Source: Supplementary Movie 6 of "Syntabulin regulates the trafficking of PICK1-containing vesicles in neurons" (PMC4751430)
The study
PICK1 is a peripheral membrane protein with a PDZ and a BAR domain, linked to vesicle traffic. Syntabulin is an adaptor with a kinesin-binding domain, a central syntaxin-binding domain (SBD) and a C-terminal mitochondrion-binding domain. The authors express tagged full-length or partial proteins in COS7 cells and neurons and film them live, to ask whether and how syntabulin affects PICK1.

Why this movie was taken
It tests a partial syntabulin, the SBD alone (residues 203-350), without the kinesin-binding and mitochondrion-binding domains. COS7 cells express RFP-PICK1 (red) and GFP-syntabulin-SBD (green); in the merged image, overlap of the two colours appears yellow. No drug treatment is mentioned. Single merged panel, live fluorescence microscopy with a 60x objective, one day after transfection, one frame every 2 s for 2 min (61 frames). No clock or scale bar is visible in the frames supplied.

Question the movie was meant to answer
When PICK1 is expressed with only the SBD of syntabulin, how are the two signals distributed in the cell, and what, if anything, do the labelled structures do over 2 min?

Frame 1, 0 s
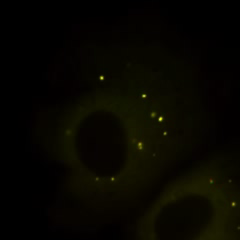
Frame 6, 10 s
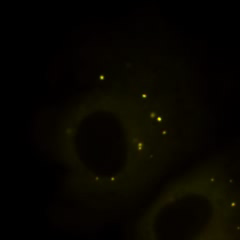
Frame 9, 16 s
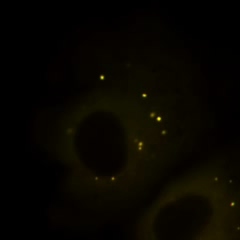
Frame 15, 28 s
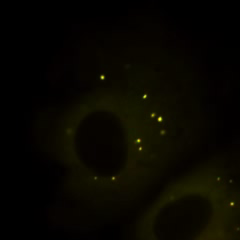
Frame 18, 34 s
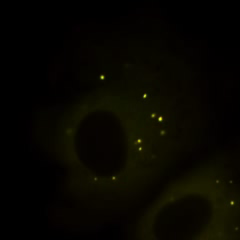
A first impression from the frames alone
An elongated PICK1-SBD punctum appears to turn while its centre hardly moves. Seen: the punctum is wider across than tall at 0-16 s, tilted at 24 s, clearly diagonal at 26-36 s and upright at 40-44 s. It stays mostly upright or only slightly tilted afterwards, and its centre shifts by a small fraction of its width. The isolated punctum nearby is round or only slightly drawn out over the same period, so a blur shared by the whole field does not explain the turn. Known: PICK1 has a crescent-shaped BAR domain that binds curved membrane. Inference: the structure may be a short tubule, or two close puncta in one assembly, pivoting around an attachment point. The notes followed only position and missed this. Small size, sampling and compression limit confidence.

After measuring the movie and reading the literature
One small elongated cluster makes a quarter turn
In a COS7 cell making PICK1 and a fragment of syntabulin, one slightly elongated spot out of eight that could be followed turned by about 90 degrees in roughly 20 seconds while staying almost in place; why it turned was not tested.

PICK1 and the syntaxin-binding domain (SBD) of syntabulin form bright coclusters in COS7 cells. The authors describe those in this movie as not moving, with only local vibration. The question was whether one of them turns on the spot.

One of eight trackable puncta did. What could not be tested comes first: there is no second SBD movie, no raw channels and no membrane or motor test, so cause and SBD-specificity are open.

I fitted a rotated Gaussian in each colour. For 20 s the punctum is wider than tall (aspect ratio 1.23, axis at 1 degree). Between 20 and 42 s the axis swings through 25, 38, 53, 64 and 75 degrees to 91 degrees, then stays roughly upright with considerable scatter. It is most elongated, about 1.5, while diagonal. The isolated punctum stays near round.

Frames 4 and 28 have almost the same sub-pixel centre but perpendicular axes, and isolated-spot pixels shifted to the target's positions stay near round. Each channel alone gives the turn, and the channel offset is small, though compression makes the channels less than independent. Passage of a fixed oblique object through astigmatic focus is unlikely but not excluded: the oblique moment changes too much, and two neighbours with larger focus changes do not flip.

Some measurements limit the reading. Projected length rises from 1.5 to 2.0 pixels and falls to 1.4, so a strictly rigid in-plane turn does not fit by itself. The centre moves by up to 0.92 pixel. The late upright shape may be partly shared by the field. Rod and doublet fit about equally, each better in some frames. Two unlinked puncta passing each other remain possible, since a resolved pair nearby swings by about 40 degrees while moving apart. The centre spreads slightly less than either end, which disfavours pivoting on an attached end. Nothing shows a tubule, and PICK1 alone does not visibly tubulate COS7 membranes under basal conditions.

It repeated in none of four other movies with tracks, including about twelve elongated puncta in movies 3 and 7; inserted copies were found in 12 of 16 trials.

The paper neither reports nor plots rotation. In-place turning of paused cargo is known from nanorod-labelled endosomes. What remains new is a single example in a PICK1-SBD cocluster. Passive jostling would be enough in principle, but that is inference.

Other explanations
1) Pixel phase, downsampling or compression: about 3%. For: small object. Against: matched-phase frames at perpendicular angles; shifted isolated spot stays near round.
2) Offset between colour channels: about 2%. For: other spots show red/green splits. Against: each channel alone gives the turn; red-green offset SD is at most 0.06 px, worst frame 0.22 px.
3) Fixed oblique object passing through focus in an astigmatic lens: about 8%. For: horizontal, then oblique and sharpest, then upright; the target's horizontal-vertical moment correlates weakly with blur area (r=0.36). Against: its oblique moment should stay constant but goes 0.02 to 0.83 to 0.07 px^2, while blur area changes only about 15%; two neighbours with about twofold area change keep block-mean axes of 38-55 deg (N114) and 29-37 deg (N133), with no 90 deg flip. Caveat: N114's oblique moment also fluctuates (0.09-0.66 px^2), so moments are not perfectly stable.
4) Round spot vibrating fast along a changing line: about 4%. For: the paper's 'local vibration'. Against: brightest and narrowest (about 0.9 px) when most elongated.
5) Two unlinked puncta sliding past each other: about 15%, inside the 80% above. For: a resolved pair in the same cell swings from 100 to about 61 deg while its gap grows from about 3.2 to 8 px; target gap also varies (1.5 to 2.0 to 1.4 px). Against: no split in 120 s; brightness near equal during the turn.
6) BAR-driven membrane tubule: about 8%, a subset of the rod reading. For: PICK1 has a BAR domain. Against: no membrane marker; GFP-PICK1 in COS7 shows no visible tubules under basal conditions (PMC9201945).
7) Motor-driven turn: about 10%, a possible cause, not an alternative to the turn. For: one direction for 11 steps. Against: SBD lacks the kinesin-binding domain; other motors are not excluded. Untested.

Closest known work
Nearest in kind, PMC11304332 (opened at passages): endosomes holding gold nanorods show discontinuous angular displacements in pause and run phases (878 and 385 events). Same: turning of near-stationary cargo in live cells. Differs: engineered probe, faster sampling, motor-linked cargo.
PMC5638882 (opened at passages): nanorod cargo in A549 cells rotates during endocytosis and transport, with a turn during a pause. Same and different as above.
PMC4751430 (opened, source): same puncta, local vibration only; no rotation.
PMC9201945 (opened at passages): GFP-PICK1 in COS7 gives tubules only after calcium influx; same protein and cell type, no rotation in the passages read.
PMC9512794 (abstract only): rotation and translation of phagosomes. PMC3635866, PMC8884907 (abstract openings only): PICK1 in granule biogenesis.
Left as new: only that one PICK1-SBD punctum was seen to turn, without an added probe. Eight searches found no report of rotating PICK1 puncta; the search covers titles and abstracts only.

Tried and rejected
Pixel-phase artefact; colour-offset artefact; field-wide blur or drift for the turn itself; through-focus astigmatism (made unlikely, not excluded); end-pivot (disfavoured by small margins); telling rod from doublet (undecided); repeat in other movies (none convincing); 50 deg candidate in movie 1 (crowding). The brightest punctum's fit diverged in a few late frames, so its late angles were not used. A strictly rigid in-plane turn is not supported because projected length changes. Physical pixel size was not calibrated; lengths are in pixels.

